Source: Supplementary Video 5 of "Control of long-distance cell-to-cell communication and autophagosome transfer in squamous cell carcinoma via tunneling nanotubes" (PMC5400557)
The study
The authors examine tunneling nanotubes (TnTs), thin membrane tubes that connect distant cells, in cultured human head and neck squamous carcinoma cells. They ask how TnTs form, what they contain and what controls them.

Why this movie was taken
It belongs to the experiments on organelles and TnTs. Live cells, most likely the SCC38 line (named for the matching figure), were labelled with MitoTracker Red CMXRos, a mitochondrial dye, shown in red. In the matching figure the cells also carried a green cytoplasmic dye (CMFDA), but only red is visible here. No drug treatment is mentioned. There is a single panel with 13 frames and a printed 10 µm scale bar. No clock is printed. The methods say organelle images were taken every 5 min, with refocusing before each picture, but the interval is not stated for this movie specifically.

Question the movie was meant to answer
What happens over time to the mitochondrial label in cells joined by a TnT, and does its position along the tube change or stay the same?

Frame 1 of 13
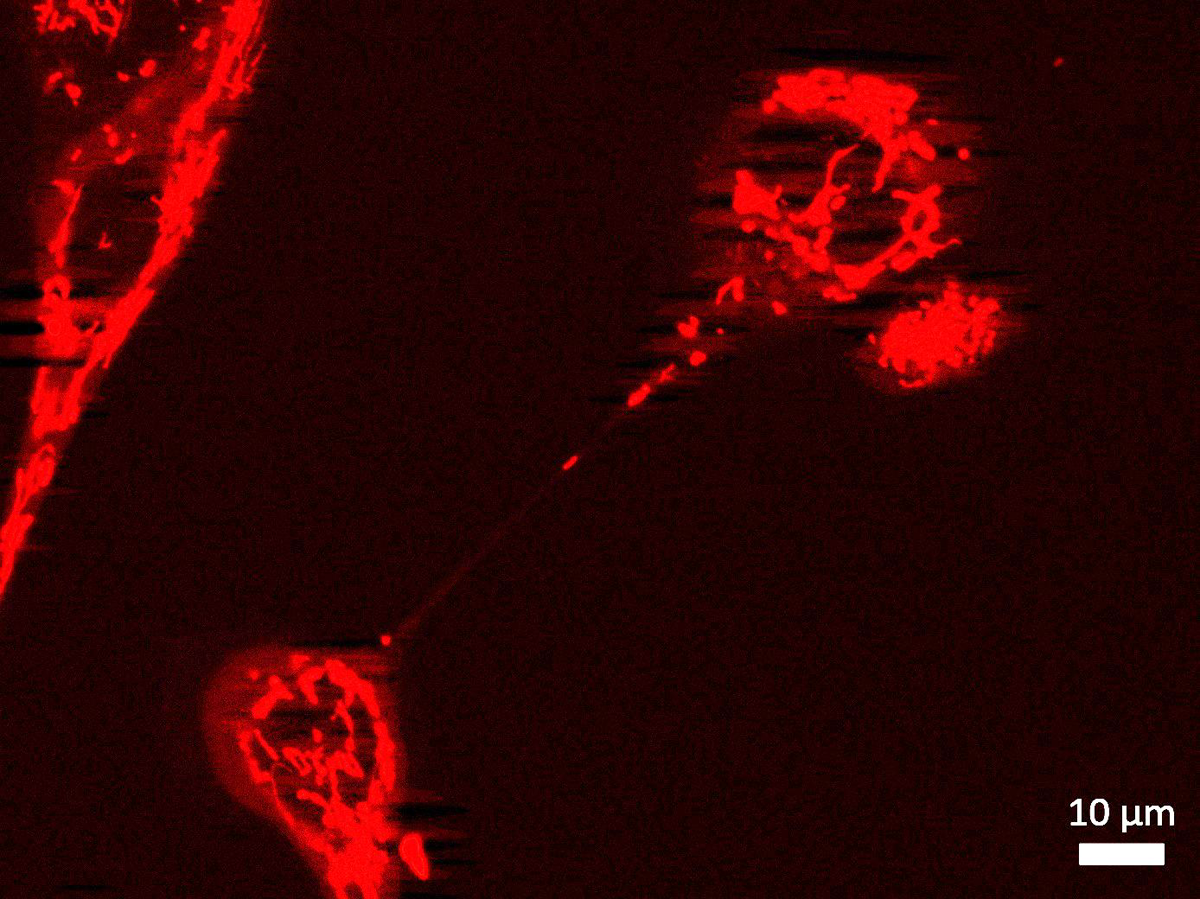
Two squamous carcinoma cells are joined by a tunneling nanotube, a thin membrane tube usually built around actin and, in thicker examples, also microtubules. In other cells, motor proteins carry mitochondria along such tracks, with the adaptor Miro linking kinesin to the organelle, and a tube open at both ends can pass them to the neighbour. MitoTracker CMXRos enters mitochondria according to their membrane potential and then largely binds to protein thiols, so here it mainly reports where mitochondria are, less reliably their moment-to-moment energy state.

Both connected cells have polarised, stained mitochondria, arranged as branched filaments and clumps around dark areas that are probably nuclei. The upper cell narrows toward the tube, and its mitochondria thin out from a network into a file of short, separate pieces. One piece, about 2 µm long, lies alone within the tube, roughly 30 µm from the lower cell, and another small spot sits where the tube meets that cell. The faint signal between them traces a continuous tube of about 40 µm.

This arrangement suggests that the upper cell supplies the tube, but one frame cannot show direction, or whether the lower end is open. The coming frames test whether these mitochondria advance, retreat or stay put.

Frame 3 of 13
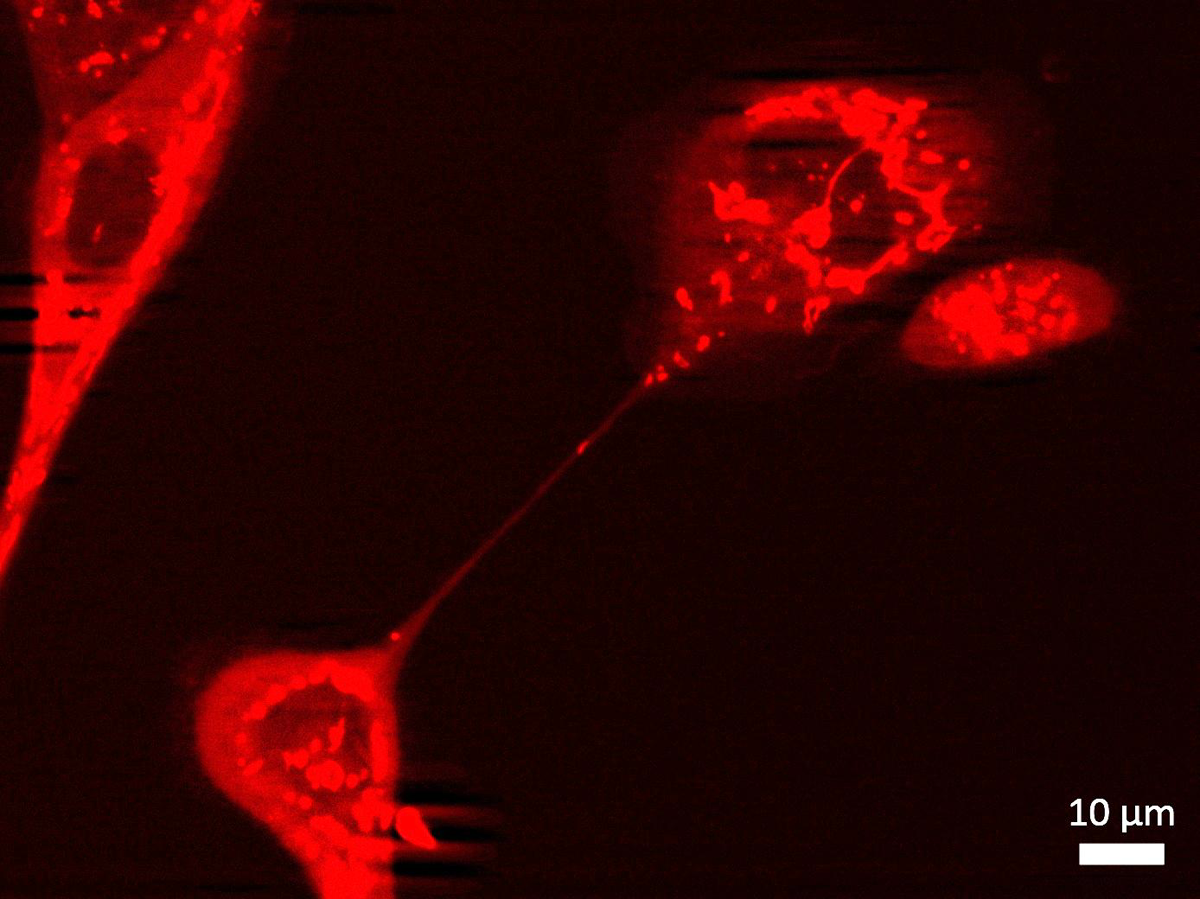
The mitochondria in the nanotube are not advancing toward the lower cell. The isolated piece has moved about 2 µm toward the upper cell, mostly in the first step, and the nearest mitochondria at that cell's tapered base have moved back slightly further, about 3 µm. With base and tube contents withdrawing together, and the gap between them widening only about 1 µm, the upper cell is more likely drawing in its base and the attached tube than motors are hauling one organelle. This weakens my suggestion that the upper cell supplies the tube.

Meanwhile, mitochondria in the lower cell change from filaments to short, rounded bodies, and diffuse signal rises in the cytoplasm of all the cells, outlining nuclei and filling the tube. Together these suggest partial depolarisation with unbound dye leaving mitochondria, possibly from light damage sensitised by CMXRos, which is known to act as a photosensitiser [PMC6009383], although refocusing or display scaling could contribute. The diffuse signal shows the tube broadening into the lower cell's corner, but not whether their cytoplasms connect.

The compact cell beside the upper one makes the largest move: it shifts about 8 µm away and stretches into a larger oval, probably by spreading on the substrate, with no visible tube.

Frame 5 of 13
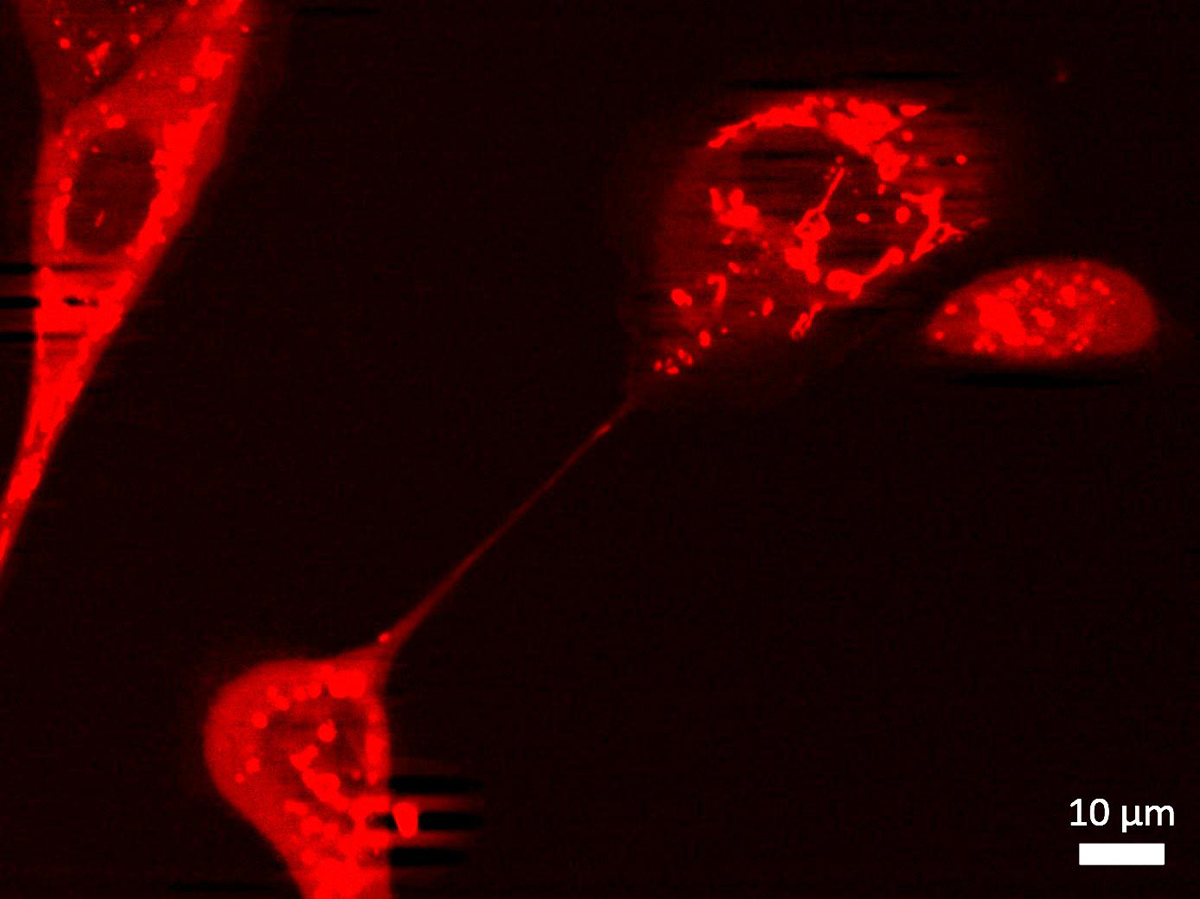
The mitochondrion in the nanotube continues backward, moving nearly 4 µm closer to the upper cell over both steps. The small spot at the lower end stays with that cell's corner, so the two are now about 36 µm apart instead of 31. The upper cell's base mitochondria also retreat about 2 µm, but its thin, faint margin does not follow and, if anything, spreads slightly toward the tube. This corrects my earlier view: the contents seem to withdraw within the base and tube, rather than the whole base being drawn in. At the probable 5 min interval, the net rate is about 0.4 µm/min, below the mean of about 1 µm/min for microtubule-dependent mitochondria in cardiac-cell nanotubes [PMC5833423]; intermittent motor pulling, actin-linked flow or tube stretching could explain it.

In the upper cell, a long mitochondrial filament loses its visible link to the upper cluster, by fission or by leaving focus. The lower cell's mitochondria remain rounded, but diffuse signal dips and partly recovers in every cell, weakening the case for progressive dye leakage. The neighbouring oval cell shifts about 4 µm away without a visible tube.

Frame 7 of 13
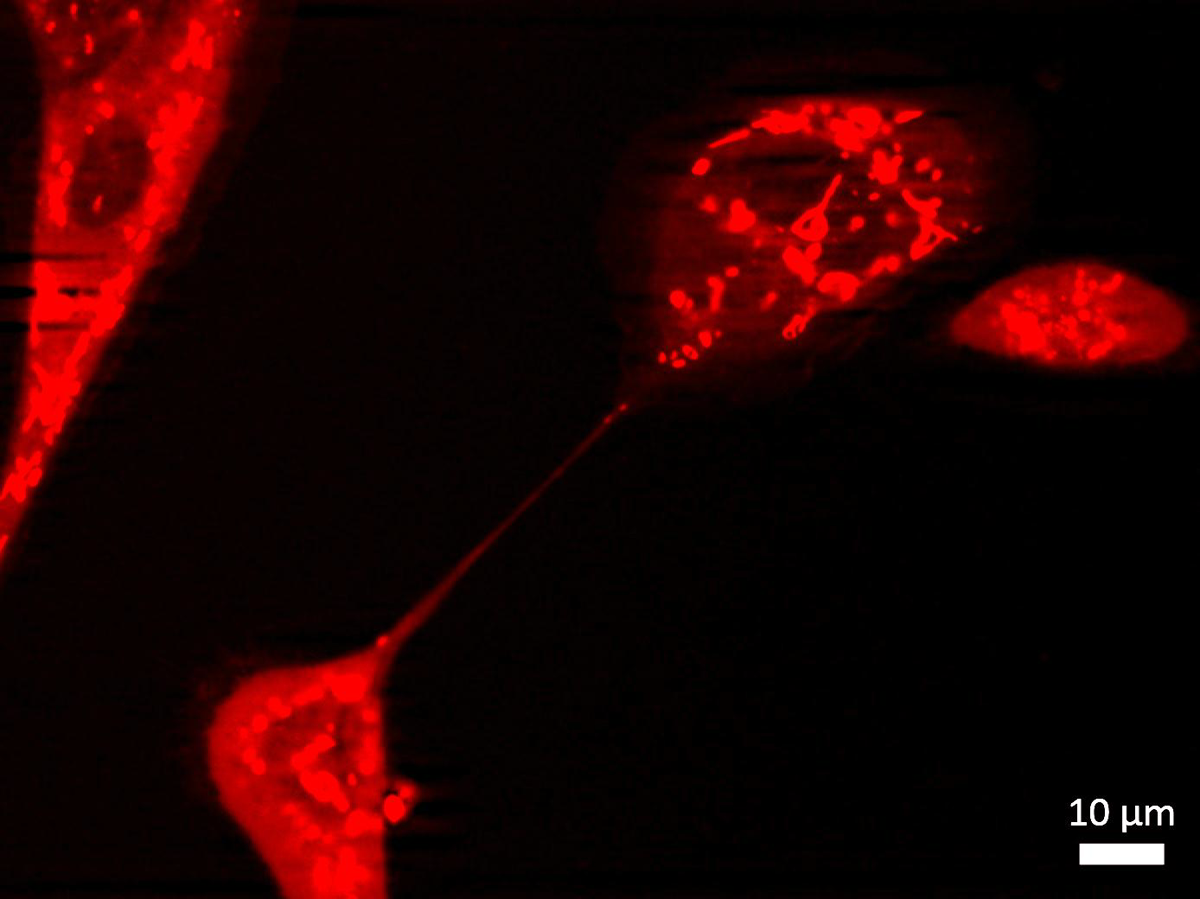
The mitochondrion in the nanotube has nearly reached the tube's mouth at the upper cell. From the first step of this interval it appears as two small spots about 2 µm apart that then move together, either after fission or as the two ends of a piece whose thin middle has dropped out of focus. Their midpoint shifts about 2 µm, roughly 0.2 µm/min at the probable 5 min interval, while the small spot at the lower end stays anchored.

The upper cell's base mitochondria move only about 1 µm, so the gap to the tube organelle narrows by about 1 µm. This weakens my view that the tube and base contents withdraw as one unit. Local motor pulling or actin flow in the tube now looks more likely, though neither is visible.

Some of the upper cell's peripheral filaments break into shorter pieces, while its looped filament persists. Diffuse signal surged and fell back in every cell, tube-linked or not, so display or focus explains it better than dye leakage. The oval cell moves about 3 µm further away, still without a visible tube.

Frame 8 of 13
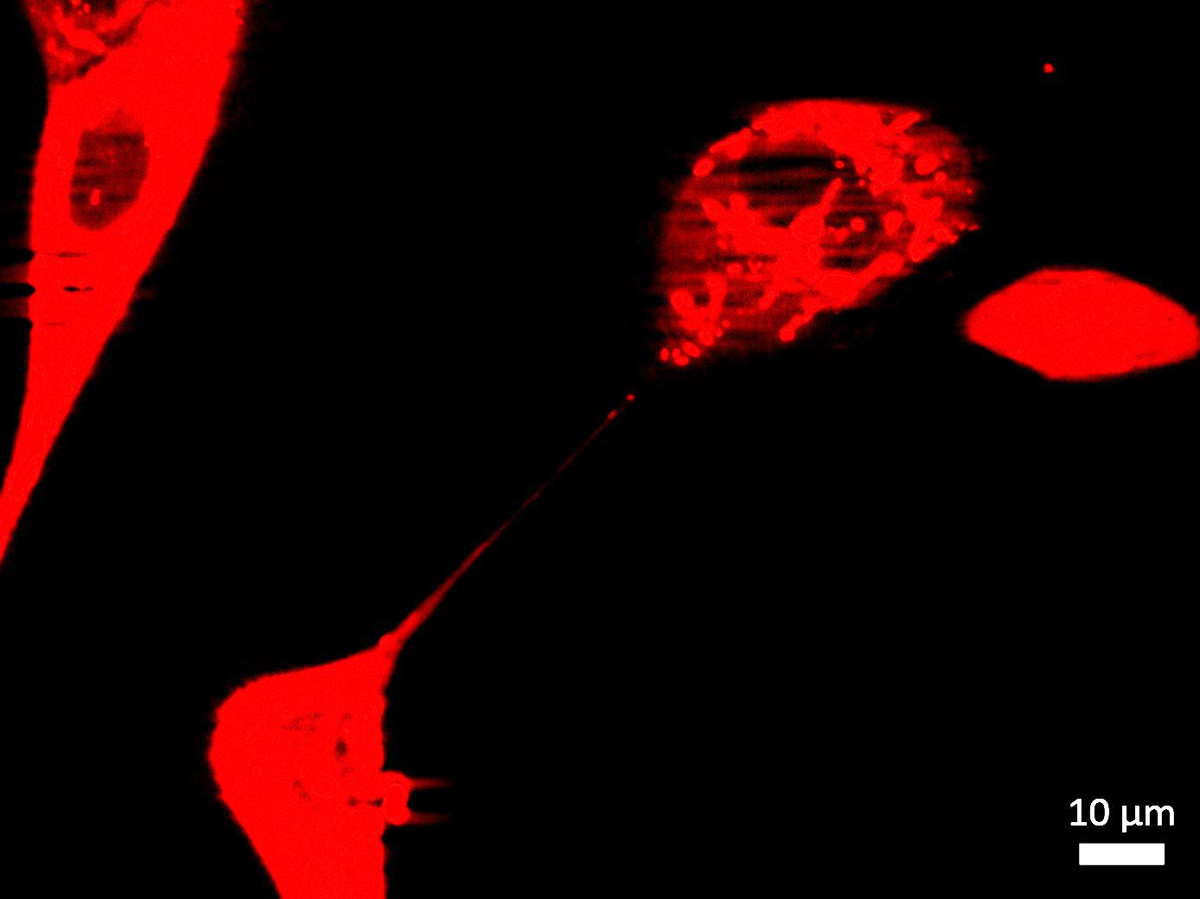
The mitochondrial signal in the nanotube keeps retreating into the upper cell's mouth, and its two spots no longer move quite in step. The leading spot shifts about 1.5 µm and the trailing one a little under 1 µm, so they now sit about 3 µm apart with no clear signal between them. This slightly favours two separate mitochondria over one piece with a hidden middle, though a thin bridge could still go undetected. The upper cell's base mitochondria and the lower cell's corner barely move, which again suggests a local pull inside the tube, probably by motors or actin flow, rather than withdrawal of the whole base.

The tube's diffuse signal fades from the lower cell toward the upper one, consistent with a tube that tapers upward or with dye-rich cytoplasm entering from below; neither shows transfer. The sudden saturation of every cell, with faint margins lost, is a display or detector change, not a mitochondrial response. The oval cell drifts a further 1–2 µm away.

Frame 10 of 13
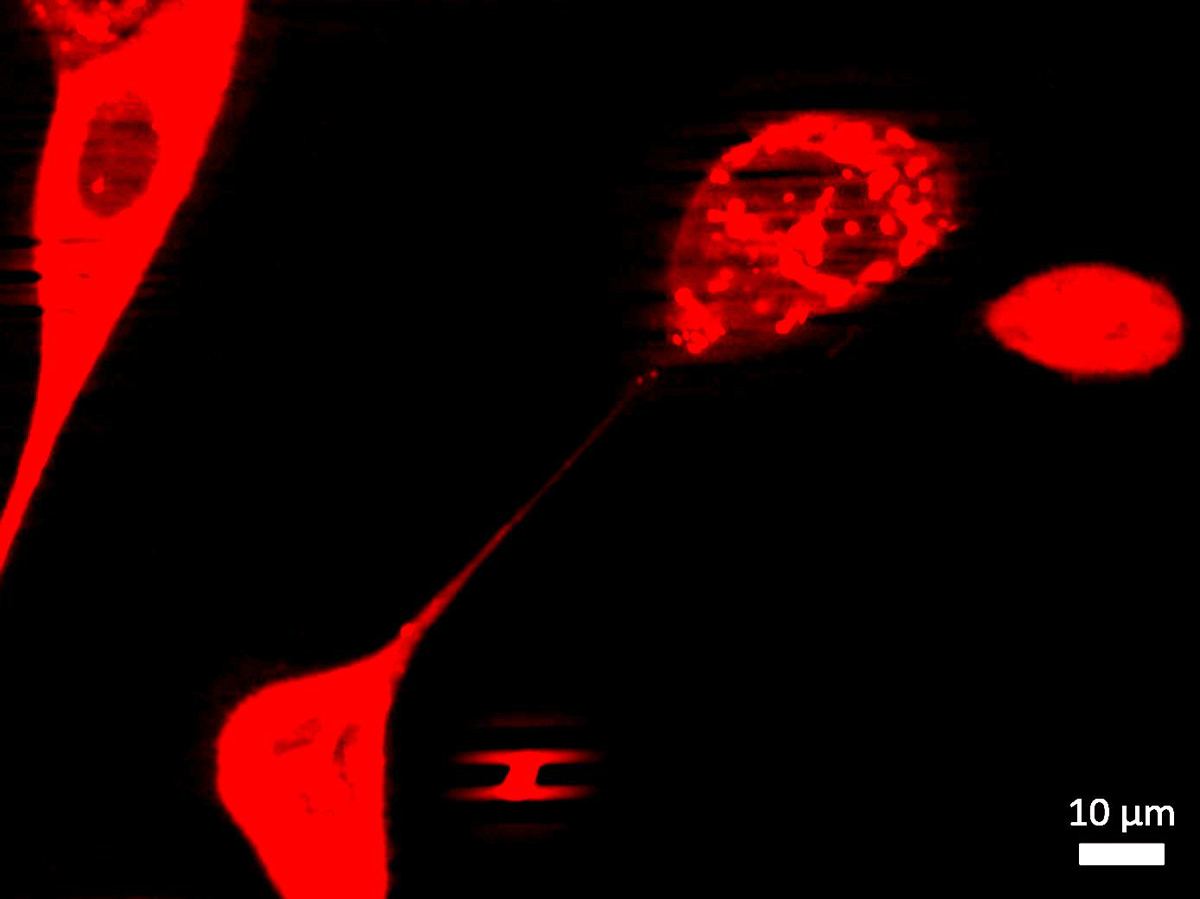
The two mitochondrial spots have reached the nanotube's mouth at the upper cell's margin, and for the first time the lower end moves too. The spot at the lower cell's corner advances about 3 µm toward the upper cell, mostly in the second step, as the corner is drawn out. My calling that end anchored no longer holds: tension in the tube, or protrusion of the lower cell, may be moving it. The separate neighbouring cell also slides about twice its usual distance in that second step, so it may span more than one interval.

The spots still outpace the lower end, travelling about 4–5 µm while base mitochondria shift about 2 µm. Tube tension may therefore contribute, but some local transport remains likely. The trailing spot gains on its partner, closing their spacing from about 3 to 2 µm, which fits two separate mitochondria or one shortening piece.

Upper-cell mitochondria look more compact and rounded, suggesting fragmentation or stress, though saturation exaggerates their width. The untethered oval cell shortens and rounds its outer end while keeping a taper toward the upper cell, probably by weakening its outer adhesions. Neither change demonstrates transfer through the tube.

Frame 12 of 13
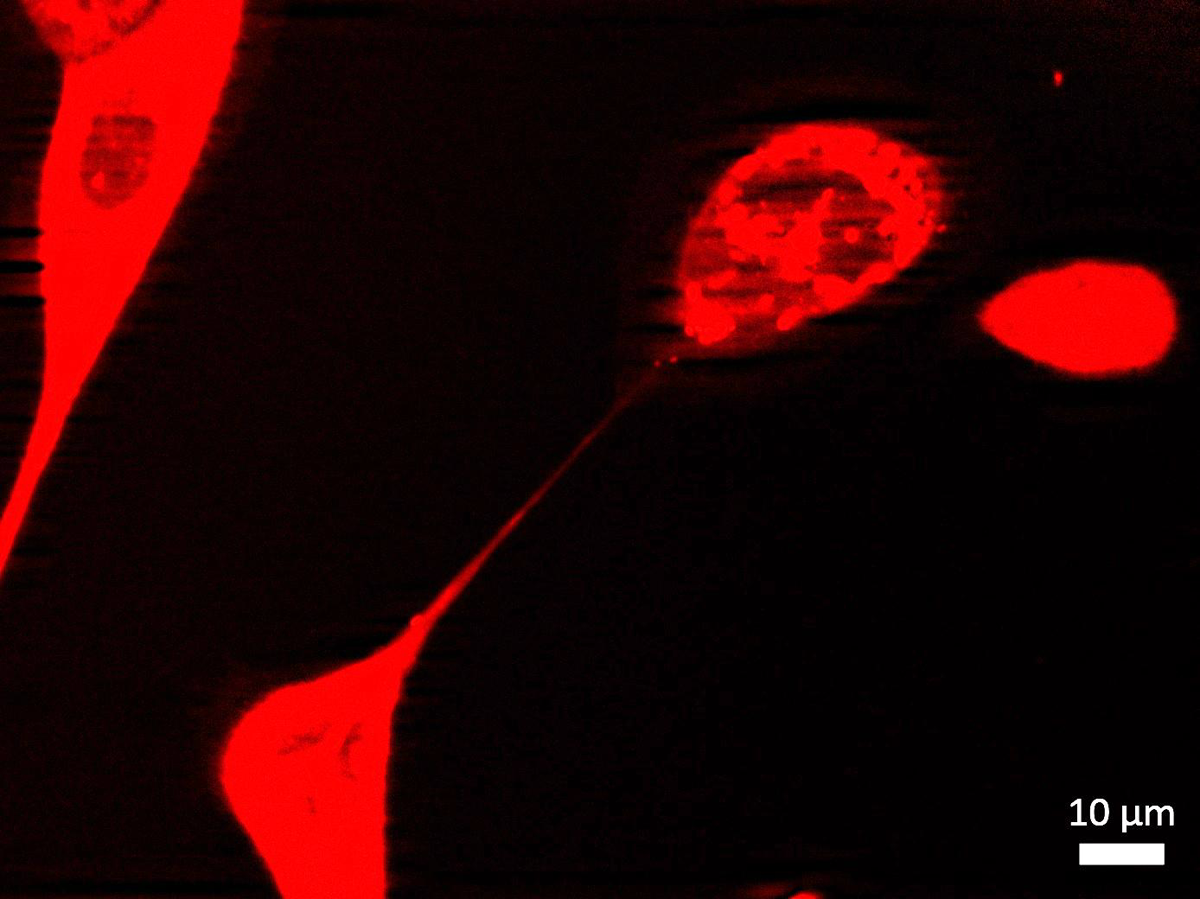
The two mitochondrial spots are carried past the nanotube's mouth and now lie within the outline of the upper cell's thin, flat base. They move about 3 µm in this direction, fairly evenly and only about 2 µm apart or less. The base mitochondria retreat nearly 2 µm ahead of them, and the spot at the lower cell's corner follows by about 1.5 µm as that corner keeps drawing out. This graded movement fits a tube pulled from its upper end, though protrusion of the lower cell could add to it. It leaves less of the spots' motion needing local transport than I suggested earlier, although they still gain about 1 µm on the base.

The upper cell's thick central part narrows by only 1–2 µm, while its thin margin, visible again in the last frame, remains spread around it. The centre is therefore compacting, perhaps by actomyosin tension, without the whole cell pulling in.

The spots remain apart from the upper cell's mitochondrial cluster, and a single focal plane cannot exclude that a stretch of tube lies over the base. The tube stays unbroken and does not lengthen, with no labelled body crossing from one cell to the other. The oval cell has stopped drifting and keeps its rounder outer end.

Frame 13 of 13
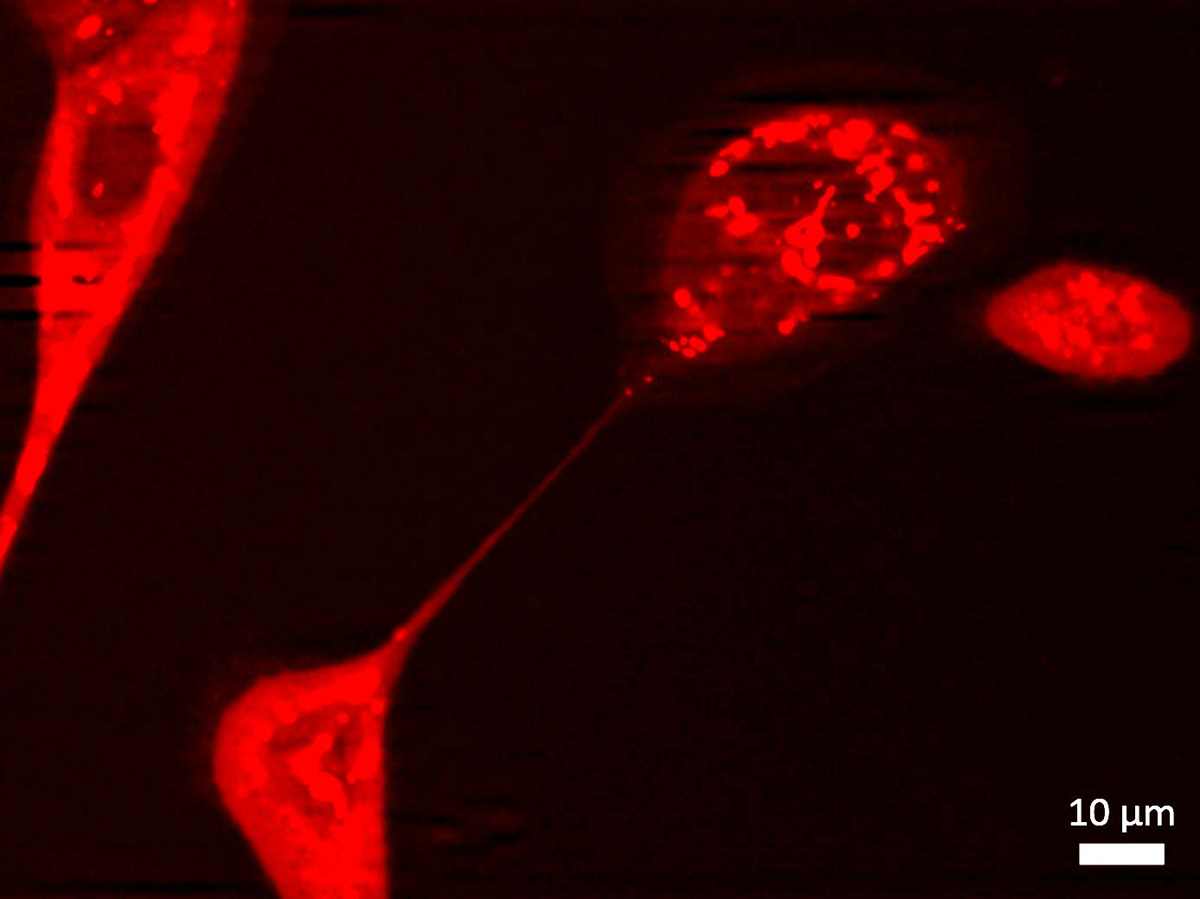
The upper cell is probably not relaxing here; this last image most likely belongs before frame 10. The separate neighbouring cell, which has slid steadily in one direction throughout, is suddenly back between its frame 9 and frame 10 positions. So are both tube spots, the lower cell's corner and the upper cell's base mitochondria, and in every cell the pattern matches frame 9 more closely than frame 12. A pulling tube could not set back an unconnected cell and restore older mitochondrial patterns at the same time. The apparent 4–5 µm slip of the spots and 3 µm recoil of the corner are therefore poor evidence for released tension.

Read in that place, about 45 min at the probable interval, the image fills the long step I noticed there. The leading spot lies just inside the upper cell's flat base and the trailing one is at the tube's mouth, about 3 µm behind and 39 µm from the lower corner spot. With less saturation, the upper cell's mitochondria appear as short, rounded pieces alongside the persistent looped filament, so their recent compact appearance was partly display. The lower cell's mitochondria are thick, rounded bodies.

The latest state is then frame 12, with the spots about 42 and 43 µm from the lower corner spot, compared with 30 µm at the start. The labelled bodies moved one way, from the tube into the upper cell's base region, without visibly crossing between cells.

